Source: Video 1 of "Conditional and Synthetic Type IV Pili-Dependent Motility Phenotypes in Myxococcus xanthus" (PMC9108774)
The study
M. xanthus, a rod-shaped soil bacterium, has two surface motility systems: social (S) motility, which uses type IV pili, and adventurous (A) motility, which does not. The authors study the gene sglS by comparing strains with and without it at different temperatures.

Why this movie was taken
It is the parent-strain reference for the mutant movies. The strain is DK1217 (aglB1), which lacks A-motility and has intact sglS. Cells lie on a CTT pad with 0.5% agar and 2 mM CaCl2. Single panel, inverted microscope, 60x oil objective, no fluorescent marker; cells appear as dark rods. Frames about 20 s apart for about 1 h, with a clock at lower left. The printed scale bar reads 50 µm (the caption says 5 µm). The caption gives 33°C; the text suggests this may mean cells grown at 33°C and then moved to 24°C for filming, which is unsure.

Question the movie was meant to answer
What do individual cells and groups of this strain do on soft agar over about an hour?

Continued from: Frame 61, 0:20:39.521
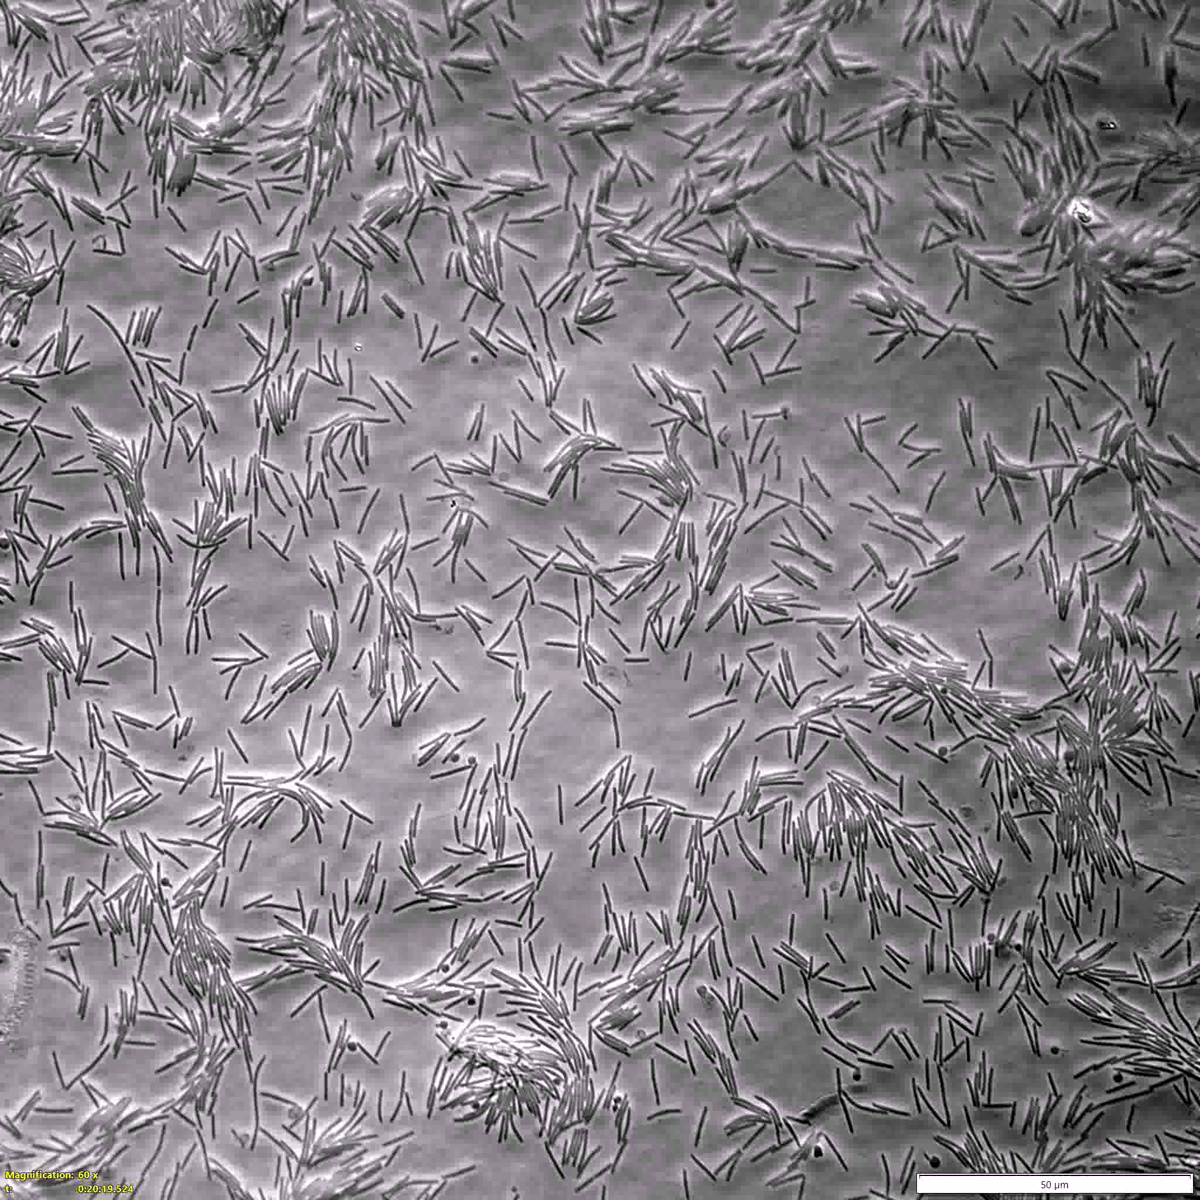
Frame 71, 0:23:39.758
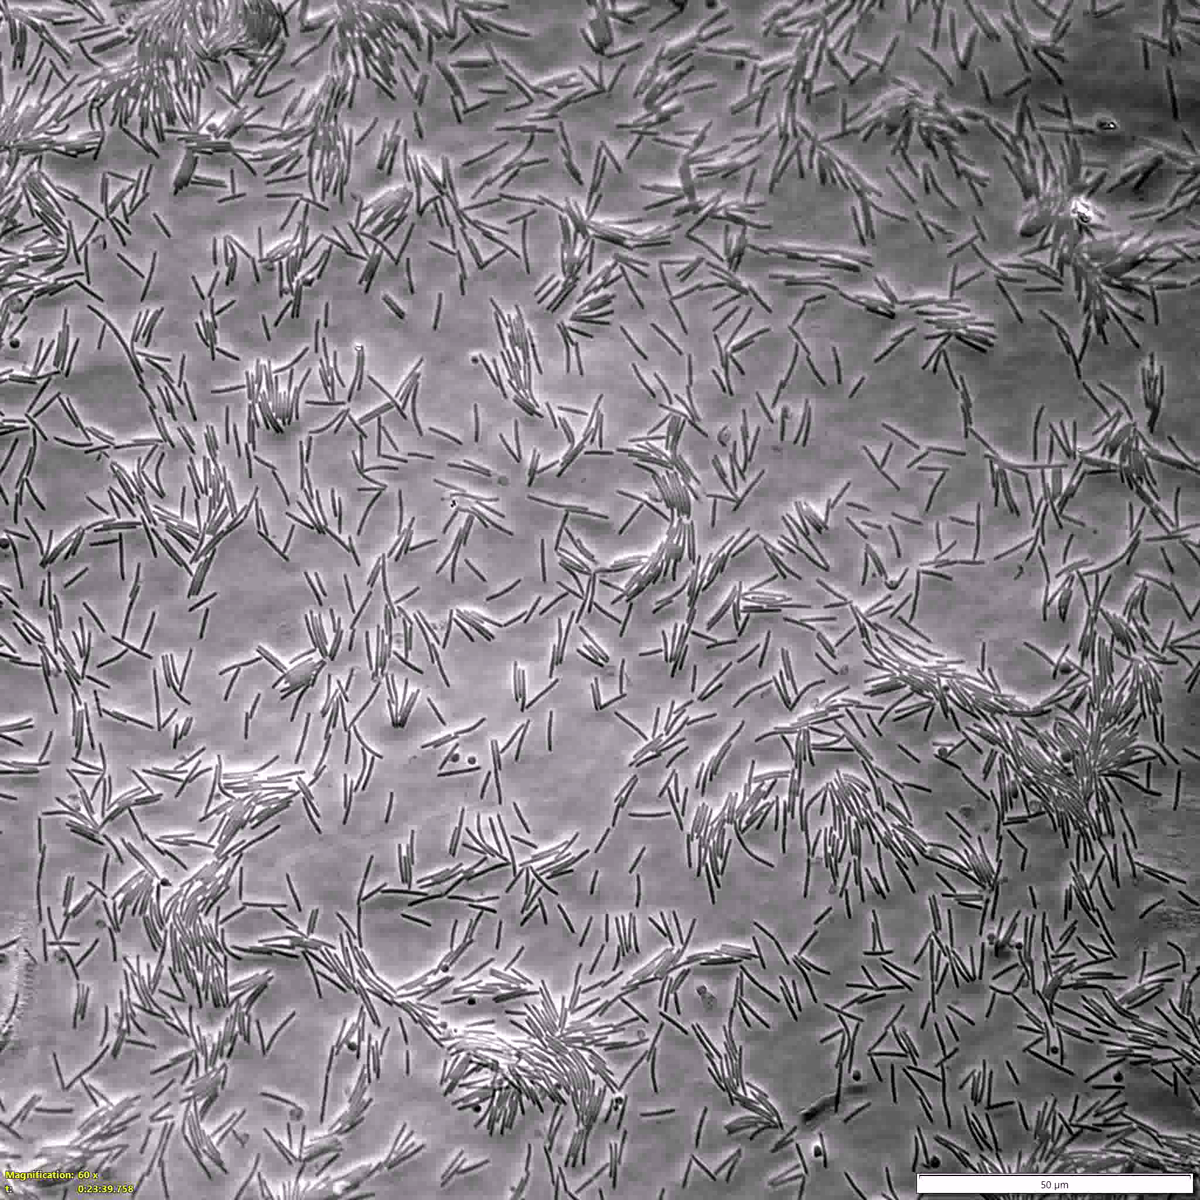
Cells now travel together as well as swapping partners. A bundle of upright rods in the upper middle stretched into a loose file, then regrouped about two cell lengths further down within roughly two minutes, and slowed after that. This suggests that several cells were being pulled the same way, probably by pili catching neighbours or shared exopolysaccharide, although members may have changed on the way. The slowing could reflect reversals, lost contacts or too few anchors on the open agar ahead.

Nearby, the compact raft that had stayed still has partly splayed as rods converged beside it, so this pause also ended, perhaps because arriving cells supplied contacts.

At the dense lower clump, rods from the left have closed into a nearly continuous curved stream, and the bundle on its other side, which had thinned, has filled in again. The clump therefore acts as a junction whose links come and go. The thin upright file in the centre has meanwhile dispersed, widening the gap there.

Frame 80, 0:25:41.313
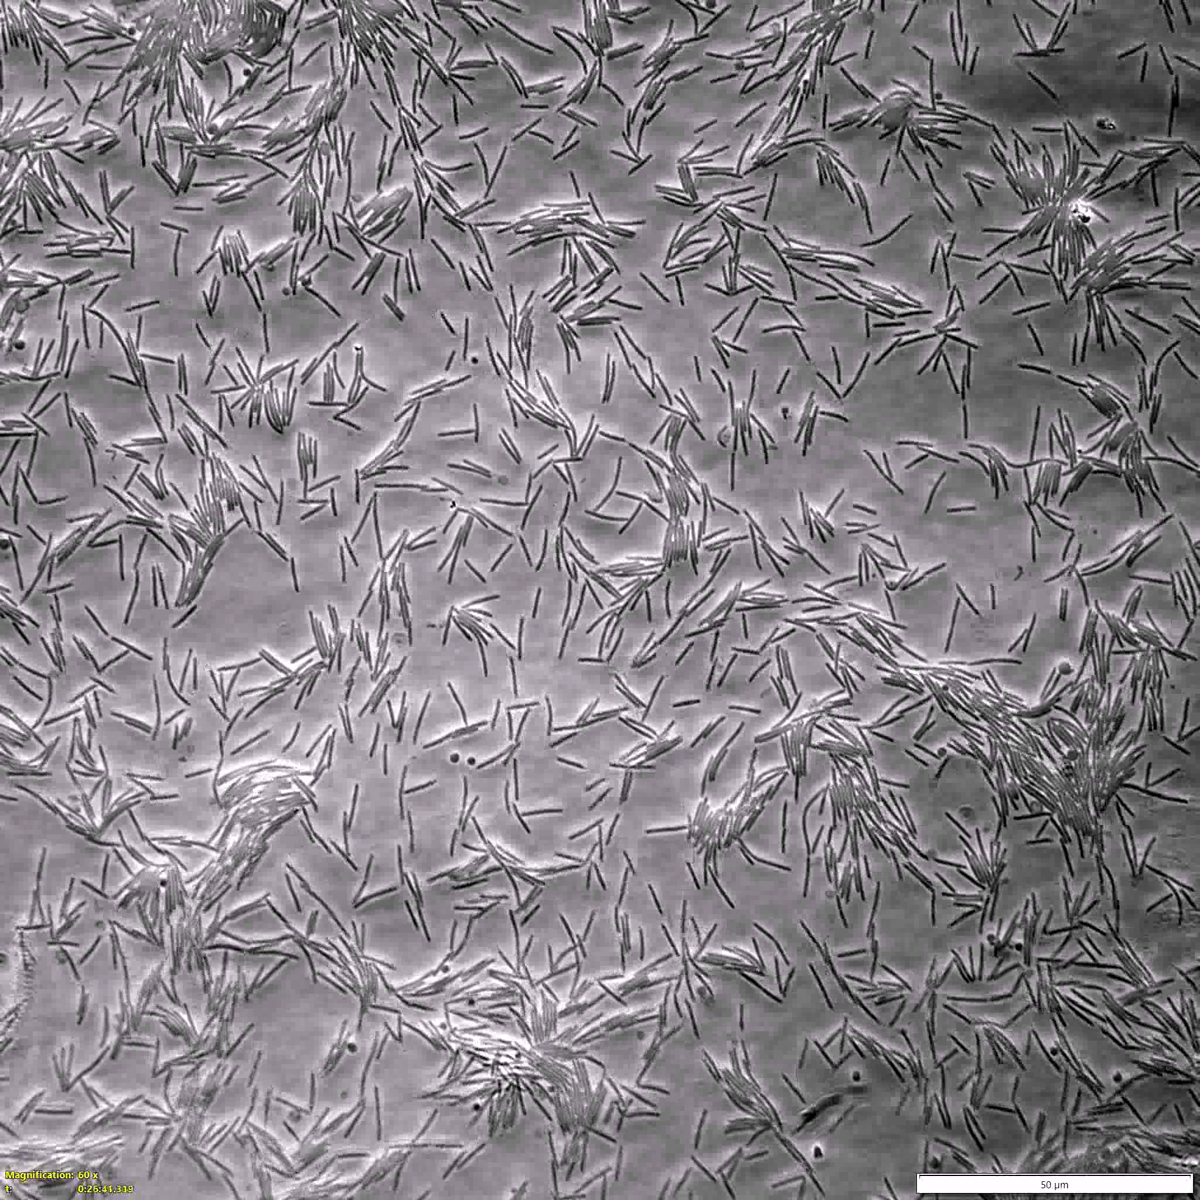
The cells are following one another across open agar: as one group leaves, another takes its place. Over about three minutes, the upright bundle in the upper middle thinned into a file, and its front rods reached the V-shaped pair below and bunched at a slant. Rods from the rafts above then came down and formed a new upright link where the bundle had been, so its earlier slowing was only a pause. The followers may be pulling on exopolysaccharide left along the path, or simply on the cells ahead; neither exopolysaccharide nor pili are visible.

Groups also compact and split. The arch left of the large right-hand cluster has separated, one arm closing into a tight raft while the other forms a descending stream. The lower-left column has gained a broad upper end, whereas the stream into the lower clump has loosened. A lone short pair and a dense raft near the upper left stayed put, again showing that contact alone does not ensure travel.

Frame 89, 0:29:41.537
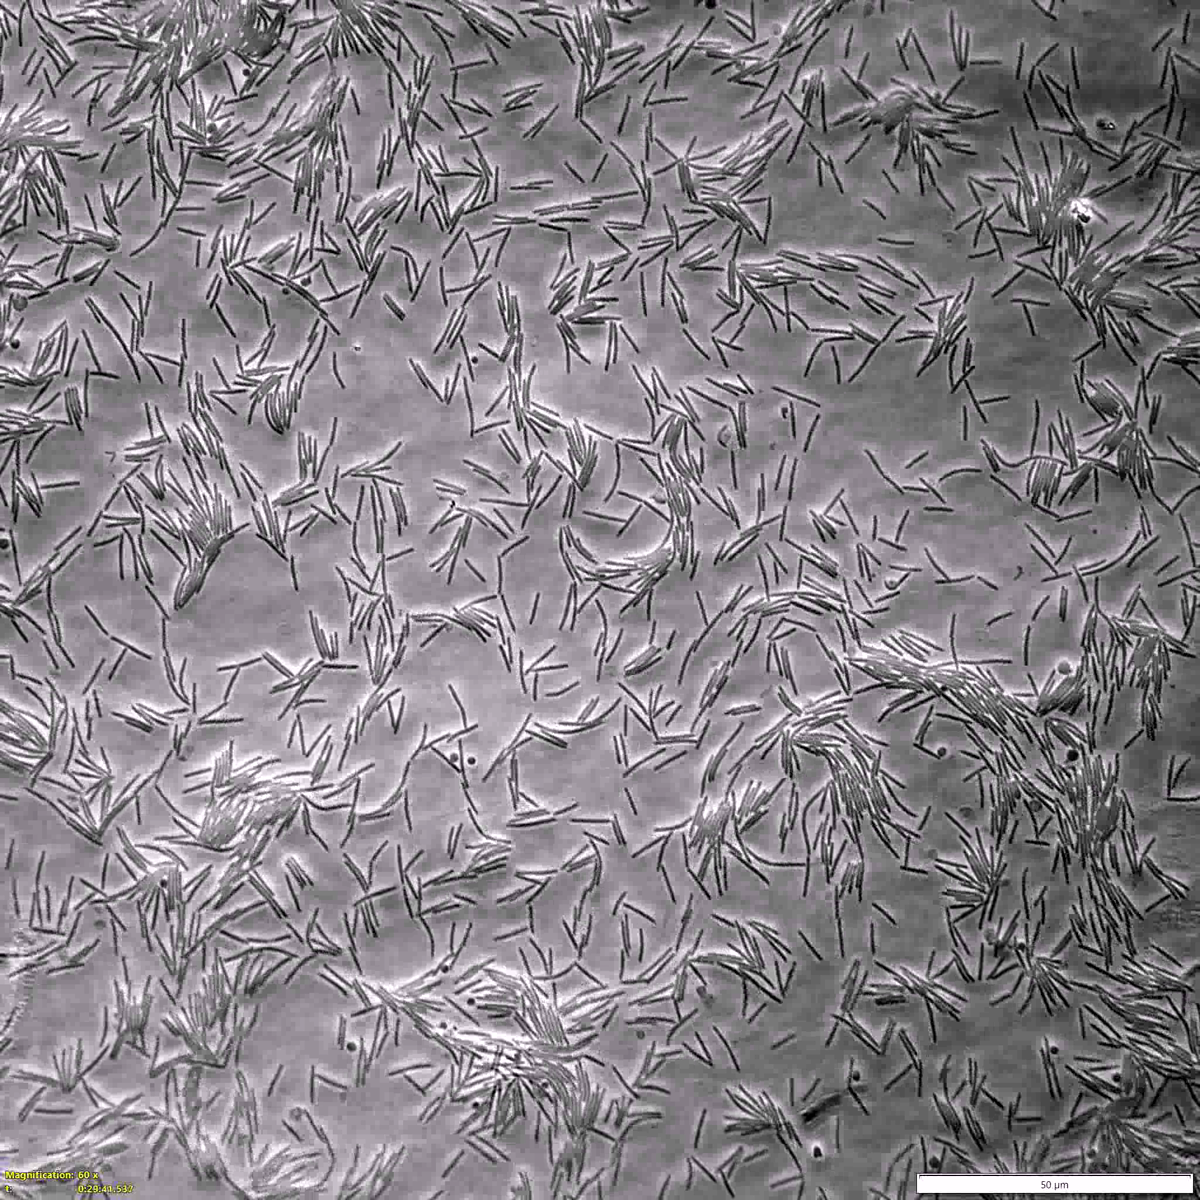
The cells have strengthened a curved path in the centre by arriving from both ends and aligning along it. Over about three minutes by the frame clock, followers coming down the upper stream packed into a slanting bundle at the former V-shaped pair, and a thin file bridged from the stream to the neighbouring column. At that column's base, splayed rods pulled in and closed into a smooth crescent. Pili catching cells ahead or exopolysaccharide laid along the path could produce this, with side contact bending each rod's course; neither is visible. A few rods enclosed by the curve barely moved, so nearby traffic is not enough to carry them along.

Elsewhere, groups loosen just as readily. A tight raft beside a small round body fanned into separate rods within about a minute, and the lower-left column kept its broad upper end while its lower part thinned. The parent cells thus renew some paths without settling into fixed aggregates.

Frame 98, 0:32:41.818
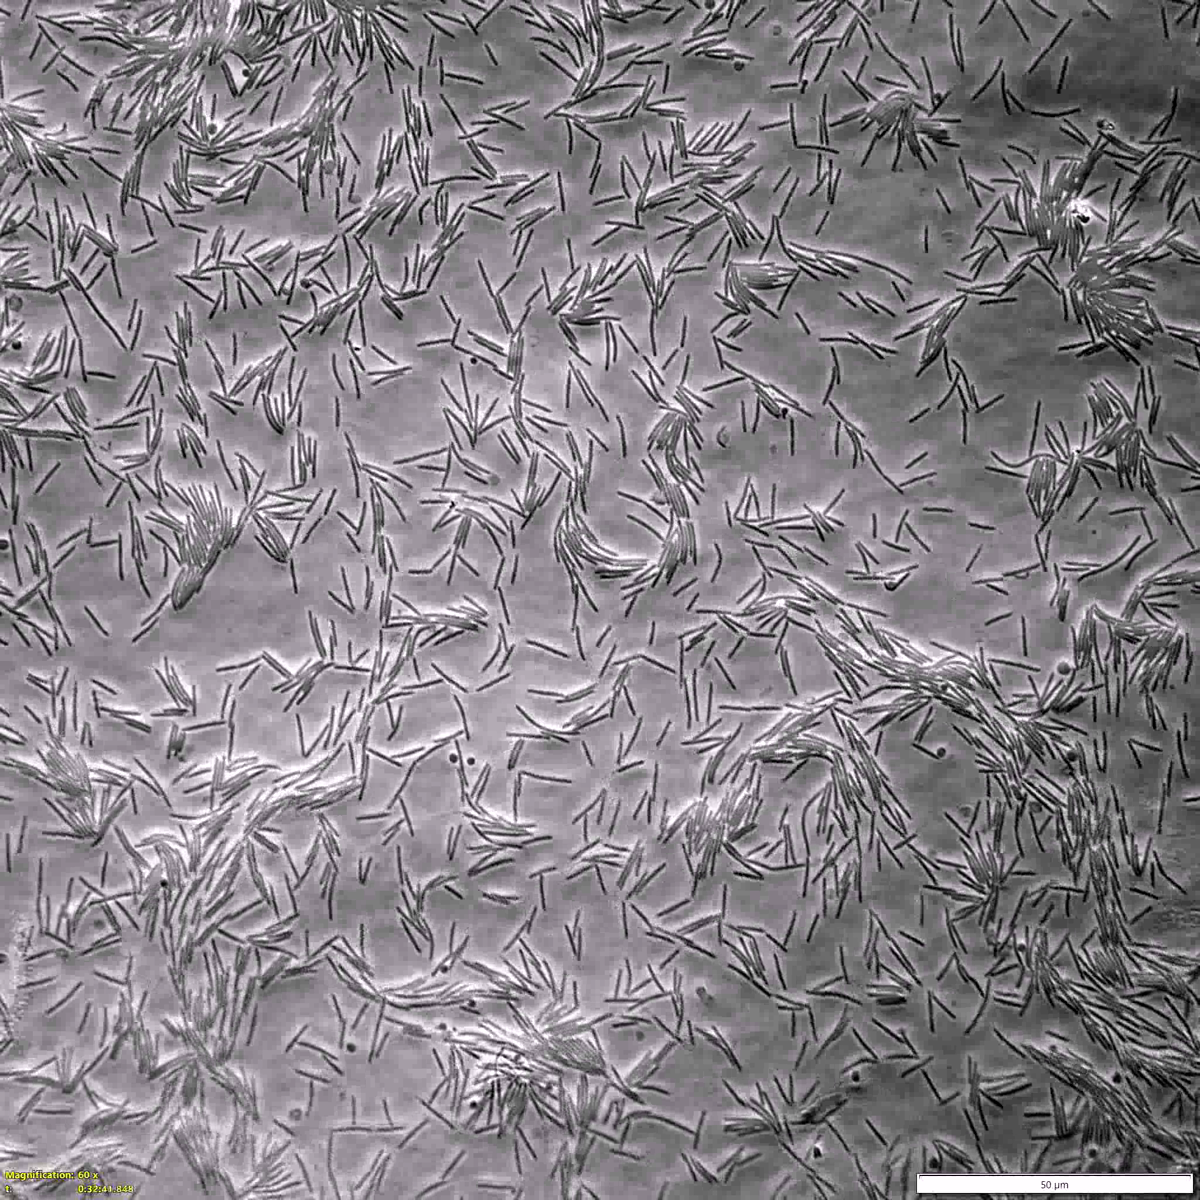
The cells are joining short groups into longer routes, strengthening some links while abandoning others. In the centre, the slanting bundle at the former V-shaped pair has stretched down to the left arm of the crescent, so rods now follow one another around a nearly continuous hook. The thin file that bridged to the neighbouring column has gone. At lower left, the column that had thinned below has refilled and lengthened, with a file reaching its upper end. Cells probably pull on neighbours ahead or on exopolysaccharide left by earlier traffic, so used routes recruit more cells, though passing rods could also simply be steered by contact.

Away from these routes, links remain brief: rods below the paired round bodies lined up toward a small arch, then split into short rafts within about a minute. The pointed bundle at mid-left kept its tip in place, perhaps held by adhesion, while rods around it rearranged.

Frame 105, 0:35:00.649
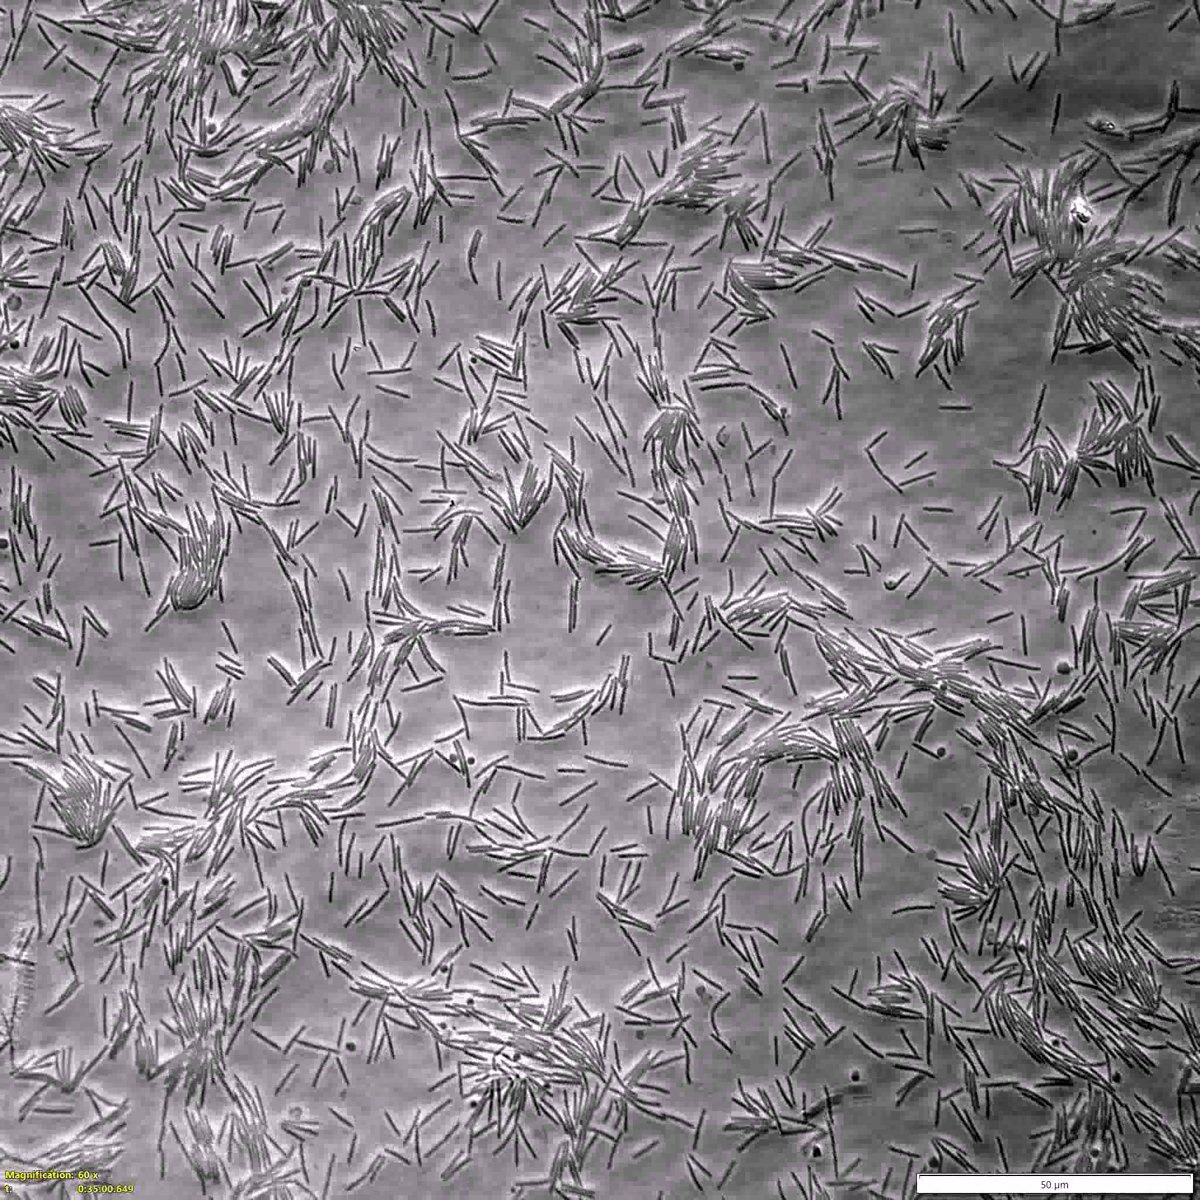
The cells are now abandoning parts of the routes they had just built, so traffic along a path does not by itself keep it. The central hook has come apart at its upper link: the stream that fed the crescent's left arm has broken into short rafts, and rods beside the gap have converged into a fan, while the crescent itself holds. The lower-left column has also parted in the middle, leaving its upper stream bent sideways above loose rods. This weakens my suggestion that used routes recruit more cells; if exopolysaccharide marks these paths, it probably guides cells only while enough neighbours remain for pili to grip, or until cells reverse.

New links form just as fast. Beside the pointed bundle, which again kept its tip, rods left a side group and lined up in a descending file within about a minute. In the upper middle, neighbouring rafts drew together into a dense, tapering bundle, probably through pilus pulling followed by side-to-side adhesion.

